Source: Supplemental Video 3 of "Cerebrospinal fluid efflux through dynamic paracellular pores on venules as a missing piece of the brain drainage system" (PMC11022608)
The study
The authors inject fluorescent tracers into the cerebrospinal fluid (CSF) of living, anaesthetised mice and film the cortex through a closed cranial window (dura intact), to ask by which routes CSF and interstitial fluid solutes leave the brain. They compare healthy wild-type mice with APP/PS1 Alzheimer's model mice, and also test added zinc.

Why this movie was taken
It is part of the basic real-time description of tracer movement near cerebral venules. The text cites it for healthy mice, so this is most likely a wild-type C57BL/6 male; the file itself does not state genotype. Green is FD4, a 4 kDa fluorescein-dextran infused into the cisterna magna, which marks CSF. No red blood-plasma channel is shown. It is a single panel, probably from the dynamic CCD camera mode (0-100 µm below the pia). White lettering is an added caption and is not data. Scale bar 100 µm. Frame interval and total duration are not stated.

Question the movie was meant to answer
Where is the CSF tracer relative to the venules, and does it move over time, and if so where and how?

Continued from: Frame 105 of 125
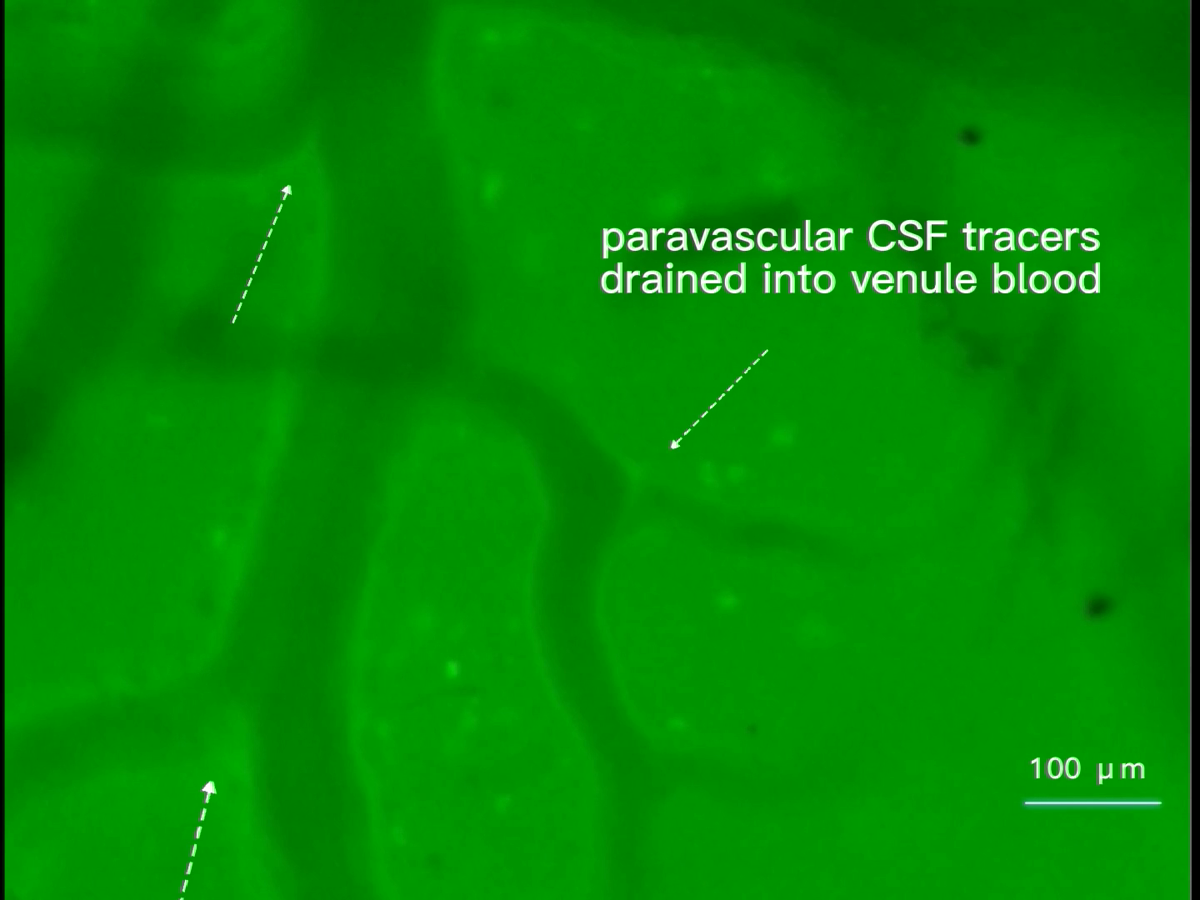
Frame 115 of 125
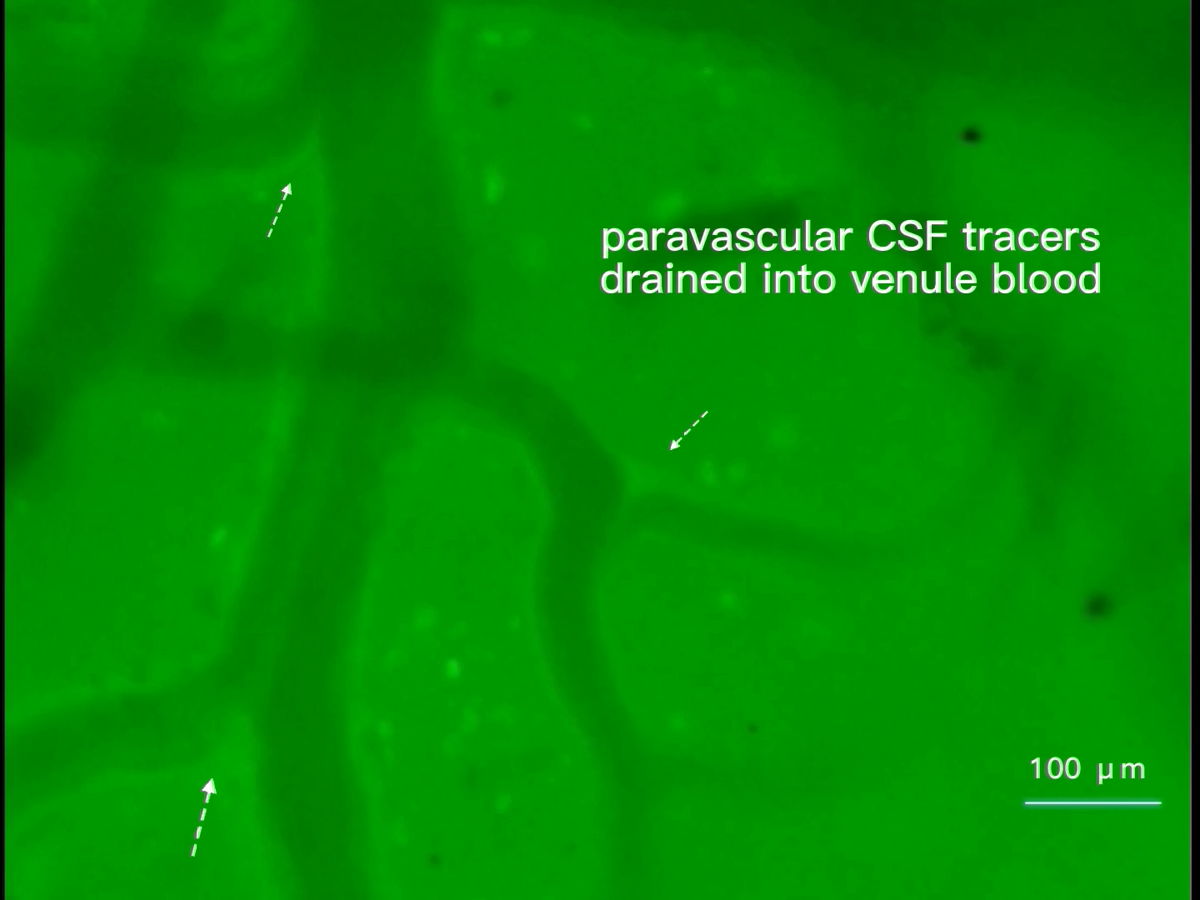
The small venule refills along its whole length, then pales slightly upstream. A thin column reaches the far bend at frame 108 and is clearer there by frame 111 as more haemoglobin fills the lumen. Supply from upstream capillaries has probably caught up. In the latest exposure the bend is a little paler while the column nearer the curved branch is darker, fitting fewer red cells arriving behind it. FD4 at the mouth remains a wedge with no stream beyond it.

In the trunk, the thin pale line again stands out inside the lumen, upward from the side tributary's junction, after being faint earlier in this interval. It marks the boundary between two streams and could be FD4-bearing plasma or a red-cell-poor layer. Nearby bright cells do not sharpen, so a change in the streams is more likely than focus. The whole field brightens by about half a percent at the same moment, as it did when the line was clearest at frame 61. Both were exposures of continuous flow in the small venule, so the line may depend on flow through the trunk, but two cases are too few to say.

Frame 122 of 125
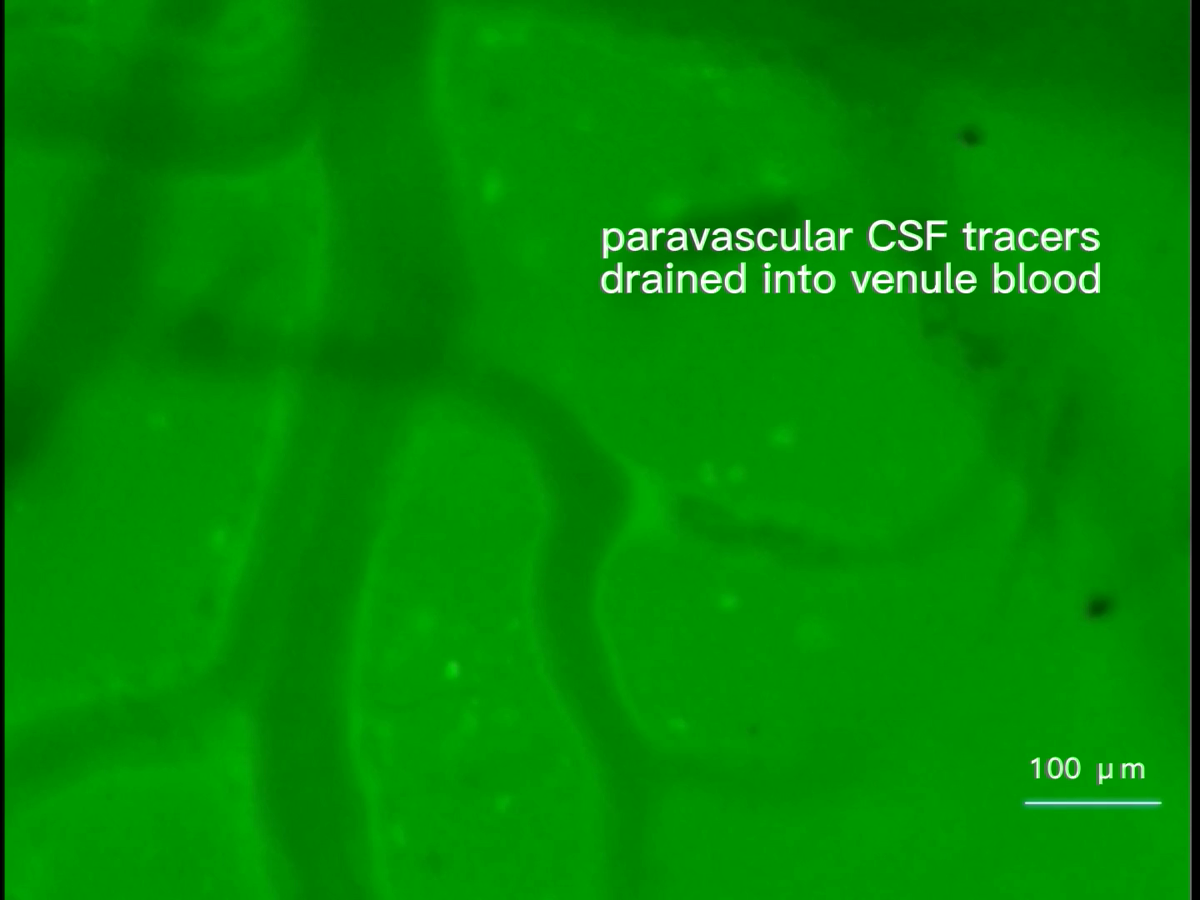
The small venule stalls, and its clumps then shift away from the curved branch instead of toward it. The column holds through frame 117; at frame 118 it appears as clumps cut off from the curved branch, with the lumen as dark as before. By frame 122 the same pattern lies about 7 µm further upstream. Flow has probably not only stopped but briefly reversed, as a short rise of pressure in the receiving vein could cause. Nearby bright cells are equally sharp, so focus does not explain it.

The mouth widens to about 25 µm of cell-free space and its FD4 fluorescence becomes the brightest of the movie, about a tenth above tissue. A bright line now also runs along the mouth's side of the curved branch to the next junction, while the opposite wall's rim is nearly unchanged. Cells pulling back must be replaced by other fluid: plasma from the curved branch, plasma separating from the clumps, or, as the authors propose, tracer-bearing fluid from beside the wall. The frames do not show which. The trunk's pale line has faded.

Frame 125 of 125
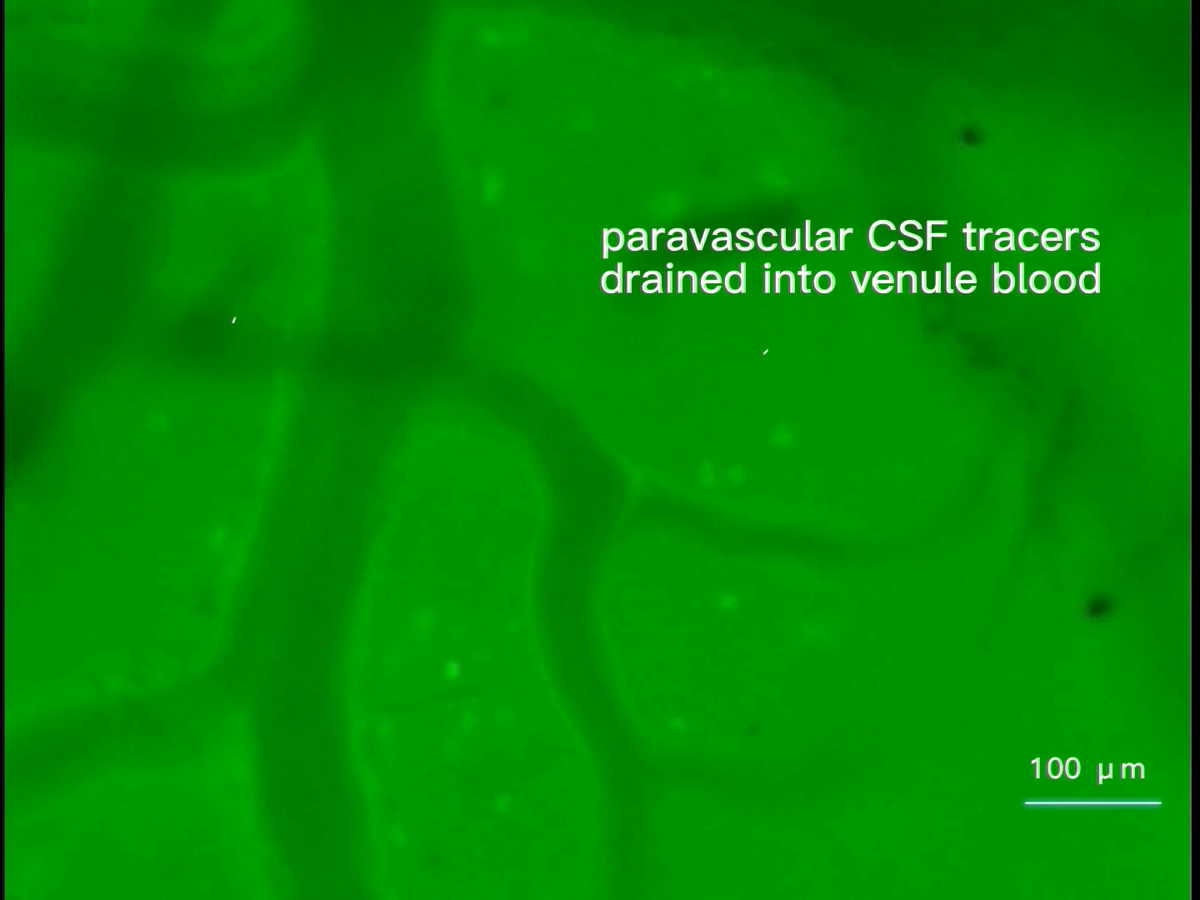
The small venule regains its connection to the curved branch. The clumped column still stops short of the mouth at frame 124; in the last exposure a smooth, narrow column runs from beyond the bend to the junction. Bright cells stay equally sharp, so red-cell inflow has probably resumed.

As the column arrives, the FD4-filled gap shrinks to a wedge at the junction's corner and the bright line along the curved branch largely fades, leaving a faint edge near the next junction. Haemoglobin masking tracer at the wall, or bright plasma being swept on, would both look like this. FD4 still edges the curved branch's opposite wall as before.

Overall, the movie shows FD4 around the venules and a small venule whose flow stalls at regular intervals, each time clearing its mouth to a bright gap. After most stalls a bright line passes along the curved branch's wall, which is compatible with tracer-bearing plasma. Without a plasma label or a visible crossing, drainage from the paravascular space into blood is not demonstrated.

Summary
Venules on the mouse cortical surface collect capillary blood and join wider veins, while CSF carrying FD4 bathes their outer walls. FD4 already filled the tissue at frame 1 and edged the trunk and curved branch throughout. The lumens stayed darker, at a steady fraction of tissue brightness, while the whole field dimmed by about 4%. Blood therefore gained no tracer relative to tissue that could be detected.

The main change was in one small venule feeding the curved branch. Its blood appeared as clumps near frames 11, 29, 47, 65, 83, 100 and 118, and as a smooth column between. Its overall darkness did not fall with the clumps, so flow probably slowed or stopped and red cells were not lost. Clumps crept about 10 µm toward the curved branch between exposures at frames 65-68 and 83-86, and about 7 µm backward at 118-122. With each stall the mouth cleared, usually to brighter than tissue, and the curved branch's dark blood spread toward it. A bright line then appeared along that side of the curved branch at frames 50, 68, 86 and 122.

Each camera exposure is held for three or four frames, giving 36 exposures. Stalls come every five exposures, with different clumps each time, so the footage is not looped. Real time is unknown.

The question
The movie answers partly. It shows FD4 in the tissue and along venule walls, which fits a paravascular location, although wall-bound tracer is possible. In other mice, a larger dextran infused into the same cistern labelled spaces around 16 of 26 pial veins (PMC11291892), so such a location is plausible but not universal.

Movement is seen at the small venule's mouth. Bright fluid occupies the cleared mouth, then a line over 100 µm long appears along the curved branch's wall, usually as the clumps advance. The opposite rim and the sharpness of bright cells hardly change, so focus is not the cause. This fits plasma carrying FD4 downstream in a side-by-side stream, which supports the authors' reading. It also fits cell-free plasma that merely uncovers tracer outside the wall. The trunk's pale line, clearest at frame 61 and again distinct at 115, has the same two readings and is the boundary between two streams. No tracer is seen crossing a wall, and FD4 already circulating in plasma could look the same, so drainage from the paravascular space is not demonstrated.

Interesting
1. The small venule stalls rhythmically. Breathing-linked venous pressure could cause this, since whole-field brightness varies by under 1% with the same rhythm, peaking just before a stall. I am confident of the regularity but not of the cause, and sparse sampling could disguise a faster rhythm. Time-stamped imaging with breathing and heartbeat records would test it.

2. During each stall the curved branch's blood spreads toward the mouth side by about 2-3 µm below the junction, while its other edge does not move outward. The two streams probably compete for space, so the fluorescent gap and line may be inside the lumen. I am fairly confident. Line-scan velocimetry with a separate plasma dye would show whether the line flows and whether FD4 is in it.

3. Bright, cell-sized spots stay at fixed places in the tissue and beside vessels. They could be perivascular or meningeal macrophages that took up dextran, as reported for a CSF tracer around pial arteries (PMC9259669), which would make cells a tracer sink. My confidence is low, because autofluorescence or trapped tracer would look similar. Imaging before infusion, then CD206 staining or macrophage depletion, would test this.

